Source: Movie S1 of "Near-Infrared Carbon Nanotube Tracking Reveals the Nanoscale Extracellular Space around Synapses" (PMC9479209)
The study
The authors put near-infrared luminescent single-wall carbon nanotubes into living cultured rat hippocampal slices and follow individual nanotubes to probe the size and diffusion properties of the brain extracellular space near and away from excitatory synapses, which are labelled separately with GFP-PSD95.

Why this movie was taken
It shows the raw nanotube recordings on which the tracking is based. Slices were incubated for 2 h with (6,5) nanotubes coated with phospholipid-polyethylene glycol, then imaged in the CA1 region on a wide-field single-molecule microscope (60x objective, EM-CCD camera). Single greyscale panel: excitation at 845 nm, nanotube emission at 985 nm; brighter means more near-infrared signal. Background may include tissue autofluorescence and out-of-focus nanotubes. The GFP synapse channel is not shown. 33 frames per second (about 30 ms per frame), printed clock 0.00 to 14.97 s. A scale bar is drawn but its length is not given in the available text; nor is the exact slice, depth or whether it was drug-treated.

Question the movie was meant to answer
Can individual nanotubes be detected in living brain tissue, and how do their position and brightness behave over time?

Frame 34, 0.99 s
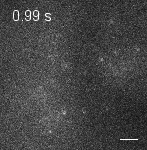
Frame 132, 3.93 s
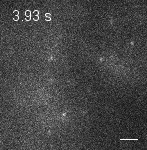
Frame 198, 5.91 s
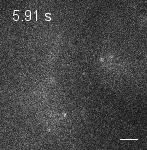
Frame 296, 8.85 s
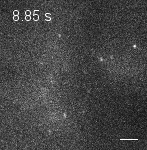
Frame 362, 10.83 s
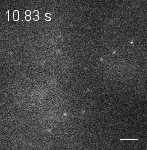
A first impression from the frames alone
One nanotube crosses the same narrow line in both directions in two fast runs separated by a long dwell. The nanotube moves about three spot widths inward at 1.9-2.5 s, paces the inner stretch for roughly nine seconds, then crosses outward along the same line at 12.0-12.6 s. The steadiest nanotube does not move, so the slice is not drifting. Sideways spread is small. Plain one-dimensional diffusion can produce fast runs, but two full-length runs separated by a long dwell could also mean two wider pockets joined by a narrow neck, or a track such as a process surface. Thermal wandering in a slender cleft is the simplest explanation. An energy or steric barrier along the cleft is the more interesting one, and it is a guess.

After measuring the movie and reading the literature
Nanotube shuttles along a narrow gap between cells
In living brain tissue, one of nine trackable carbon nanotubes ran quickly along a narrow 3-micrometre path, wandered for almost ten seconds, and ran back, and random motion in a thin gap accounts for most of this without needing a barrier.

What cannot be tested comes first: this is the paper's only movie, with no synapse channel, depth information or image of the extracellular space. The claim therefore covers one nanotube, and the channel around it is inferred from where it goes.

The motion itself is real. In 1 of 9 trackable tubes there are two fast opposite runs along one line about 3.3 um long: inward at about frames 62-85 (2.5 um in 0.66 s) and outward at about frames 403-422 (2.1 um in 0.6 s). Elongated tracks are seen in 3 of 9 tubes; the other six barely leave their place or move about equally in all directions. The steadiest tube stays still, the 8 others show no shared movement, and no second spot appears on the track. A swap in dim frames is unlikely but not excluded.

Several measurements narrow the first reader's account. The 9.5 s stay is broken by an excursion two-thirds of the way out near frame 304. In one of two outer stays the tube leaves the line and spreads sideways, 0.79 px against at most 0.43 px in earlier windows. This fits a wider pocket or fork. On the inner stretch, sideways scatter is close to localisation noise, so the width of the gap is not known.

Plain diffusion in a closed line gives as long a stay in 20% of simulations and as deep an occupancy valley in 21-25%. A potential built from the occupancy does not explain the runs better, and mobility is not lower mid-path. The barrier is therefore unsupported, though two crossings could not exclude one.

Some results go against uniform diffusion. Paired runs this fast occur in 1.4-2.3% of simulations at the best-fit or upper D, less at the lower bound, and long-lag displacement is also high (2-3%). Step shuffling gives 0.5-0.7%. But the test was chosen after seeing the track; allowing for nine tubes, 0.8% becomes about 7%, and 0 of 8 other tubes show an excess. Mobility rising outward would explain the runs (21%), yet it worsens the long-lag fit and direct outer estimates do not show it. Motors or flow confined to this channel remain untested.

The source shows this field as a still in Fig. 1D and plots other tubes with patches joined by strands in Fig. 3A. PMC7351768 already describes nanotube tracks as channels connected by pools. What remains is one timed example of a known behaviour.

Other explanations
1) Energy or steric barrier (two pockets, neck): FOR: occupancy minimum at about S=2 px, 1.4 kT; wider late outer stay. AGAINST: uniform diffusion gives an equal valley in 21-25%; a potential built from the occupancy does not help paired runs (P 0.016-0.028) or the MSD ratio; binned D is not lower mid-path; the tube turns back mid-path near frame 304. 0.08.
2) Mobility that changes along the path: FOR: D 0.12/0.30 raises paired runs to 21%; binned D rises outward, with wide intervals. AGAINST: fits to outer stays are 0.095 and 0.138, not higher, and this model makes the MSD ratio rarer (0.4-1.6%). Possible variant of the main account; not supported by direct estimates.
3) Directed transport on a cell process or by a motor: FOR: 8-10 frame step correlation 0.16-0.19, just above the null 95% range. AGAINST: 3-5 frame correlations are null-like; 3-4 um/s is fast for kinesin (established knowledge). 0.05.
4) Local flow or tissue movement: AGAINST: no coherent motion in 8 other tubes; an earlier centroid check gave shifts of 2-3 px in two mobile tubes (neighbour in run 1, low2 in run 2) that the full tracks put at the 72nd and 46th percentile of their own motion along the line. Flow confined to this channel is untested. 0.05.
5) Two tubes swapped: no simultaneous second spot; dim frames. 0.03. Remaining 0.04: depth effects or unlisted.

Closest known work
Nearest: PMC7351768 (passages opened): nanotube tracks in mouse substantia nigra include explorations of several um, channels connected by pools, and restricted domains; EM pools about 200 nm joined by channels under 100 nm. Same: probe, method, geometry. Differs: region and adult mice. Left as new: only the timing of one tube's two crossings set against 1D simulation, which gives a hint and no mechanism. Others: PMC9479209 (source, opened), patches and strands in Fig. 3A. PMC10242443 (passages): quantum dots in hippocampal slices, heterogeneous confinement, one dot passing between layers. PMC12767062 (passages): heterogeneous D and width. PMC9105540 (review, passages): nanotubes entering tiny channels. Godin 2017 is cited there, not opened.

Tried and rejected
Slice drift and co-motion of other tubes: not found. Duplicate frames: none. Second spot: none. Barrier potential from the occupancy: no better than uniform. Mid-path slow zone: not seen. Dwell or valley as barrier evidence: 20% and 21-25% under the null. Two-zone mobility: helps the runs, worsens the MSD ratio, and is not matched by outer fits. Paired-run excess in other tubes: 0 of 8, P 0.20-0.80. A short-lag MSD slope (D 0.127) made the runs look rarer (P<0.001); the likelihood fit softened this.

